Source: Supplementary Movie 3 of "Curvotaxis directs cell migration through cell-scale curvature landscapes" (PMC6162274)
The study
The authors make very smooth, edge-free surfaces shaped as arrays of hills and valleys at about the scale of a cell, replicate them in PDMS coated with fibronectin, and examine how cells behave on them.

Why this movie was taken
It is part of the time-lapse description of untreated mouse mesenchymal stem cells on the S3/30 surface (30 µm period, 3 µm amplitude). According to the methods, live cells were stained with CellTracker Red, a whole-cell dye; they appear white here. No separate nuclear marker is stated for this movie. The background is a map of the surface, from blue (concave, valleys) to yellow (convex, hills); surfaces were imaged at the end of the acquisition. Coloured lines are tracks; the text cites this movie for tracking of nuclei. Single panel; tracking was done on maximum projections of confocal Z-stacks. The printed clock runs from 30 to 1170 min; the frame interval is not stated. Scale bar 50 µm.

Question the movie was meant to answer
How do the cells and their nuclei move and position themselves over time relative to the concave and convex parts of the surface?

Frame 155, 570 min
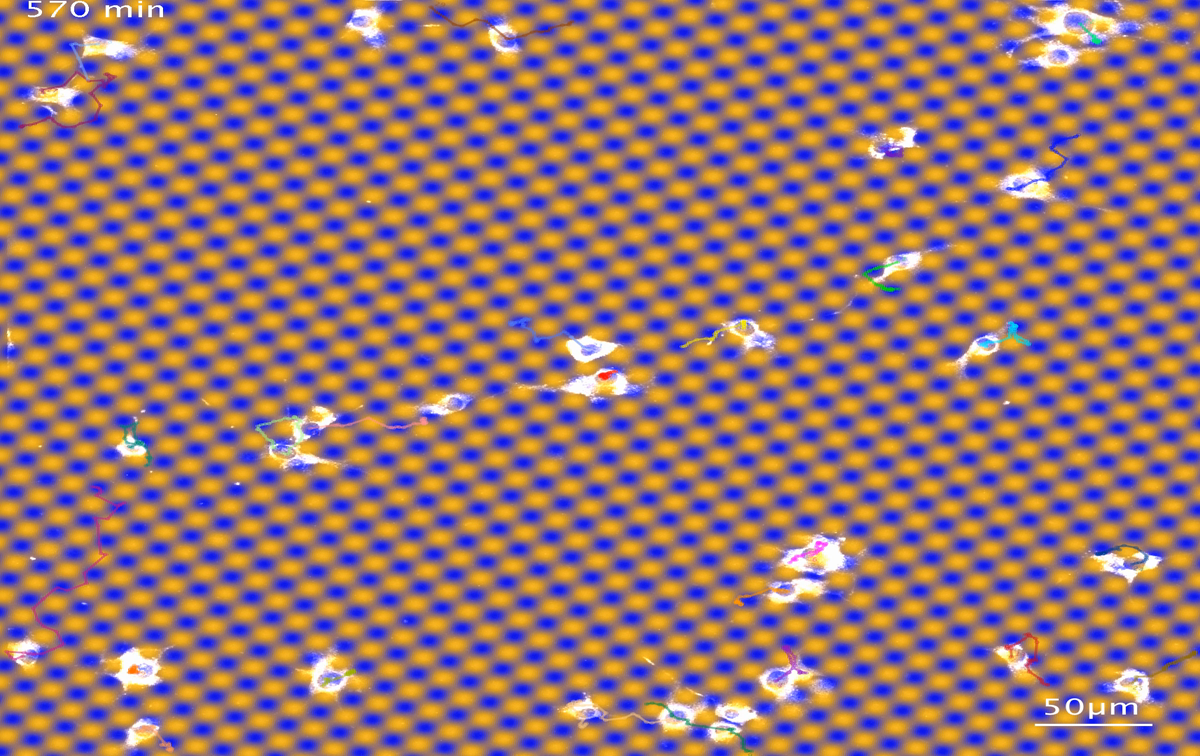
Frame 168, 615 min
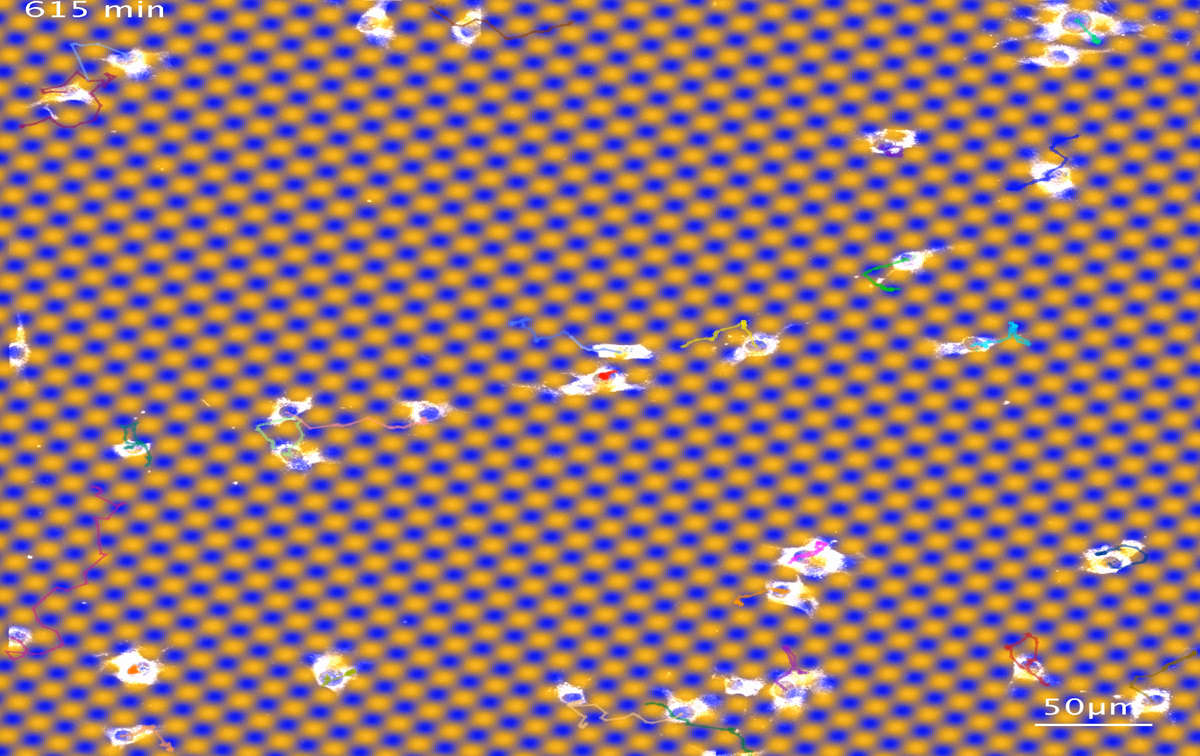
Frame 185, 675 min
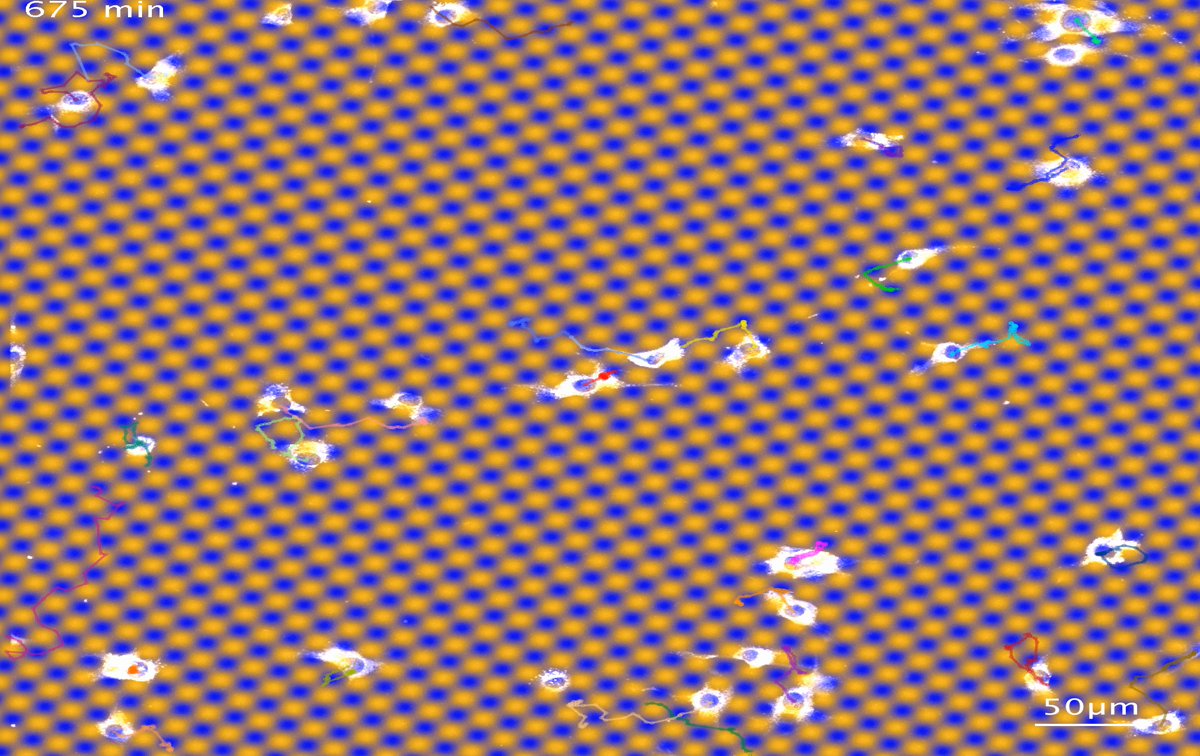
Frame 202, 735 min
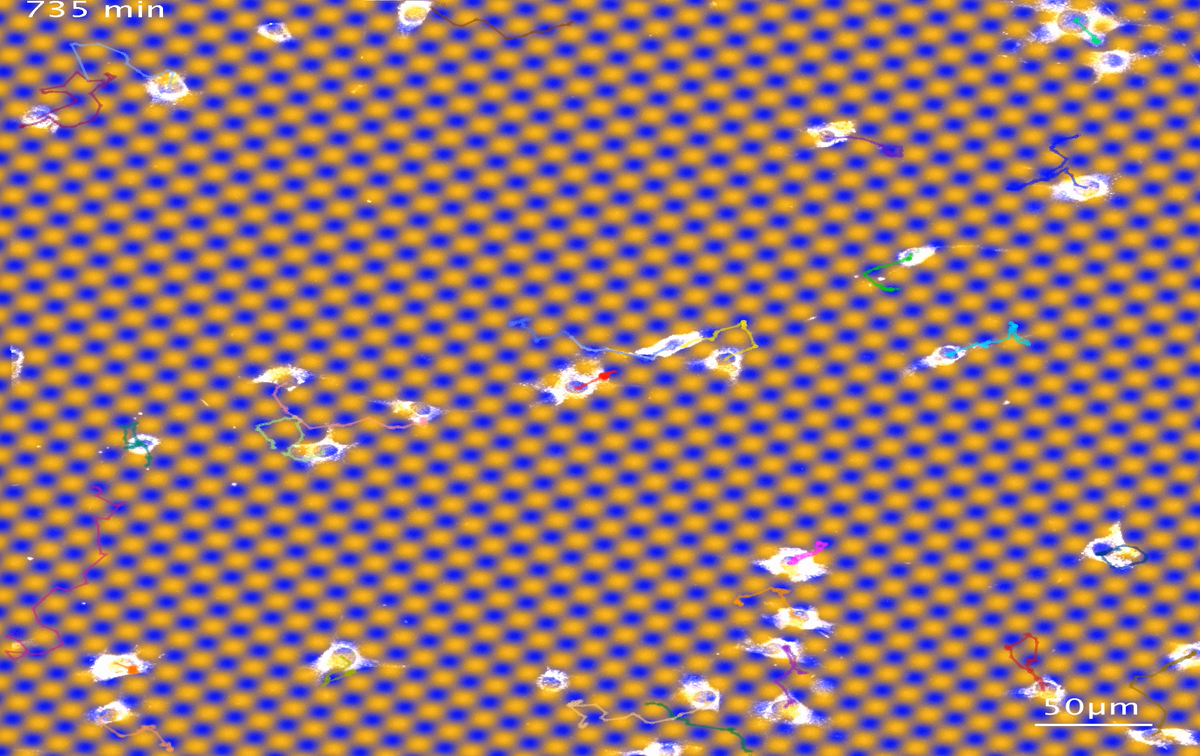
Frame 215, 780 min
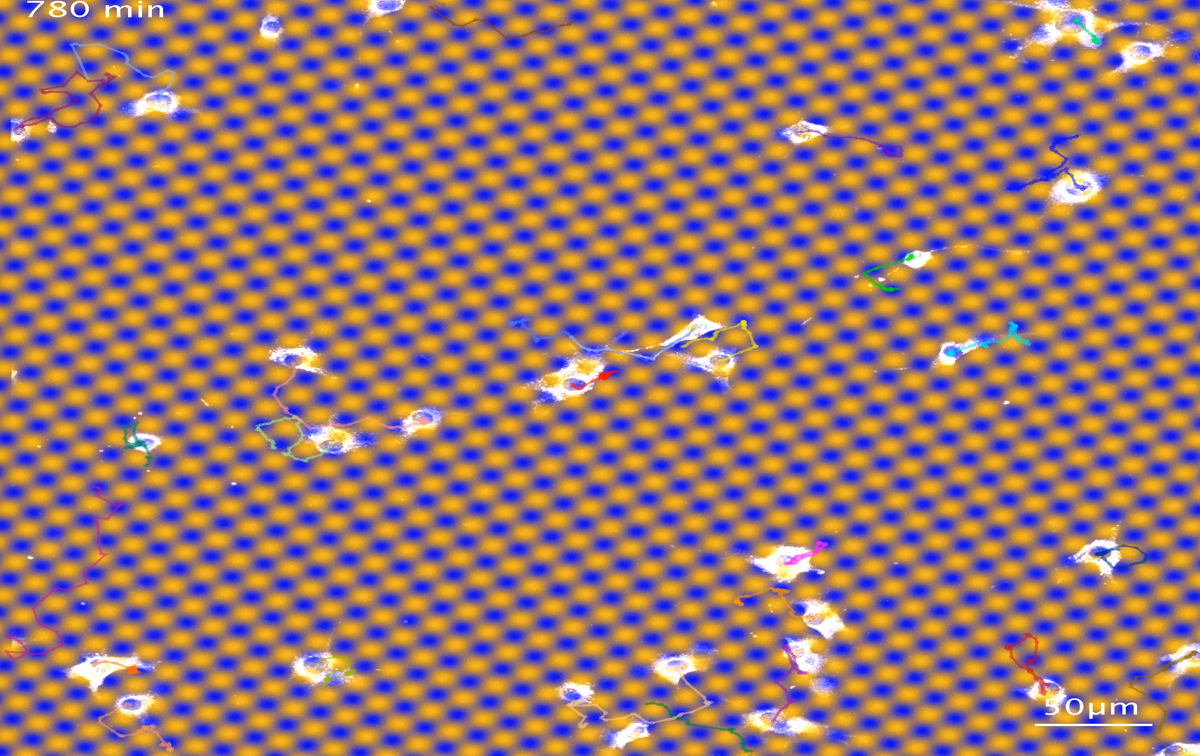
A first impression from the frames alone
Two cells trade places twice and appear to use the same stops. Frames: at 570 min the blue-tracked cell lies to the left of the yellow-tracked cell. By 870-915 min the blue-tracked cell is close to the yellow cell's 570 min site, and the yellow-tracked cell is near a site the blue cell occupied around 645-705 min. At 1035 min the yellow cell is still on the left. The two come side by side around 1080-1125 min, and by 1170 min the yellow cell is on the right again. Parts of the two tracks run almost parallel. Established: many mesenchymal cells repolarise away from each other on contact (contact inhibition of locomotion), and migrating cells can leave adhesive or matrix residues. Inference: the relief may limit the available stopping sites so that cells pass and exchange them, or one cell may follow cues left by the other. Coincidence on a lattice with few nearby valleys is the main alternative.

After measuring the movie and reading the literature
Two cells pass, reusing the same three valleys
On a bed of hills and valleys, one stem cell went through the same three valleys, in the same order, that one neighbour had used hours earlier, and the two passed each other twice; this is one pair picked by eye, and chance walks on such a grid are enough to explain it, although weak trail-following is not excluded.

What is untested comes first: there is no flat-surface movie, no stain for matrix or membrane residue, and only 8 nearby pairs were read by eye, so the cause of the reuse is not shown.

The event itself is real. The movie holds 77 time points at 15 min. I fitted the lattice, labelled each valley and read which one each nucleus occupied. Yellow moves along a row of three valleys, stops in the third, steps into the next row at about 600 min and walks back. Blue arrives from the left and goes through the same three valleys in the same order, 4.5 to 10 h after yellow left them. They pass at about 800 min in adjacent rows. Yellow then re-enters two valleys both had used. At about 1100 min blue returns left, yellow steps out, and the left-right order reverses again. One detail of the first reading is wrong: at 870-915 min yellow is one valley away from blue's 645-705 min site. Labels did not swap: nuclei never shared a valley at the times compared, and Movie 4, a mirrored, segmented version of this trio, outlines two nuclei through the first pass.

Is it special? Independent simulated walkers from the same starts share at least three valleys in 5-10% of runs; once blue is next to yellow's old valleys, 14-27%. Across 8 nearby pairs, 2 share three or more: this one and a sister pair also shown in Movie 5, where the daughter re-enters four of her sister's valleys, three in order. The 8-pair total is 10 against 4-5 expected, P = 0.04-0.07; without this pair, chosen by eye, 7 against about 4, P = 0.12-0.19. A first version that treated the sisters as unrelated gave a stronger excess, P = 0.009-0.03. All totals lie above chance, and my choice of regions favoured crossing tracks. So chance is enough, but weak attraction to used ground is not excluded.

Trail following is known: cells leave footprints that steer their own path, and fibroblast tracks steer cancer cells. Thin fibres trail blue here, but none is seen lasting on yellow's route until blue came. Walk-past is a known collision outcome, though yellow left its row while blue was about six steps away.

The paper reports valley hopping and shows this trio; I found no analysis of pairs, passing or reuse. A test would track all pairs automatically, compare ordered reuse with lattice walkers, stain residues and add flat PDMS.

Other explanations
1. Residue or trail following (about 15-20%). For: ordered, same-direction reuse in this pair and in the sisters; excess over chance, borderline with all 8 pairs (P = 0.04-0.07); retraction fibres visible behind blue at about 750-855 min and debris behind the Movie 5 cell; footprints and membrane tracks known elsewhere. Against: blue came 4.5-10 h after yellow left; no residue was seen lasting on yellow's route until then; yellow's return could be memory of its own path; the excess is not significant once this pair is left out.
2. Contact-driven exchange (about 10% as main cause of the route; may contribute to side-stepping). For: bodies touch or nearly touch around 750-825 and 1080-1110 min while nuclei stay in separate valleys. Against: yellow left its row at about 600 min with nuclei about 6 steps apart; no reversal was shown to be timed to contact.
3. Identity swap: below 3%.
4. Drift or map misregistration: the map was taken at the end, so nuclei could be offset from pits; it would not change the order of the two cells.

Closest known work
Nearest: PMC6162274 (source, opened): same cells and surface, valley-to-valley hopping; no pair analysis. Left as new: one described example of two neighbours passing and using the same valleys in order; no new mechanism.
PMC8257581 (opened, passages): MDCK cells leave long-lived footprints that bias their own later path; conditioned substrates affect later cells. Differs: flat patterns, controls, matrix staining.
PMC10431708 (opened, passages): fibroblast membrane tracks followed by cancer cells. Differs: two cell types, flat substrates, tracks shown directly.
PMC5161303 (opened, passages): model of two-cell collisions with walk-past and double walk-past; cites about 2% walk-past for neural crest cells. Differs: one-dimensional stripes.
PMC12137650 (opened, passages): single T-cell random-walk model on one-direction waves; no pair reuse in the passages read.

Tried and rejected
Automatic extraction of track lines by colour: the blue line blends with the map; a first attempt ran out of memory. Lattice-symmetry null for this pair: at least 3 shared valleys in 12.5% of 64 combinations, coarse. Eight-pair null: first version counted the sisters' birthplace as reuse and gave P = 0.009-0.03 for the total; corrected in a check, but both are reported because I made the correction after seeing the first result. In these simulations walkers ignore each other, whereas the cells keep apart. The pink/green/neighbour group in Movie 3 overlaps by eye but was not counted. No field-wide count of all tracks. Speeds in µm not computed because the printed bar is inconsistent.

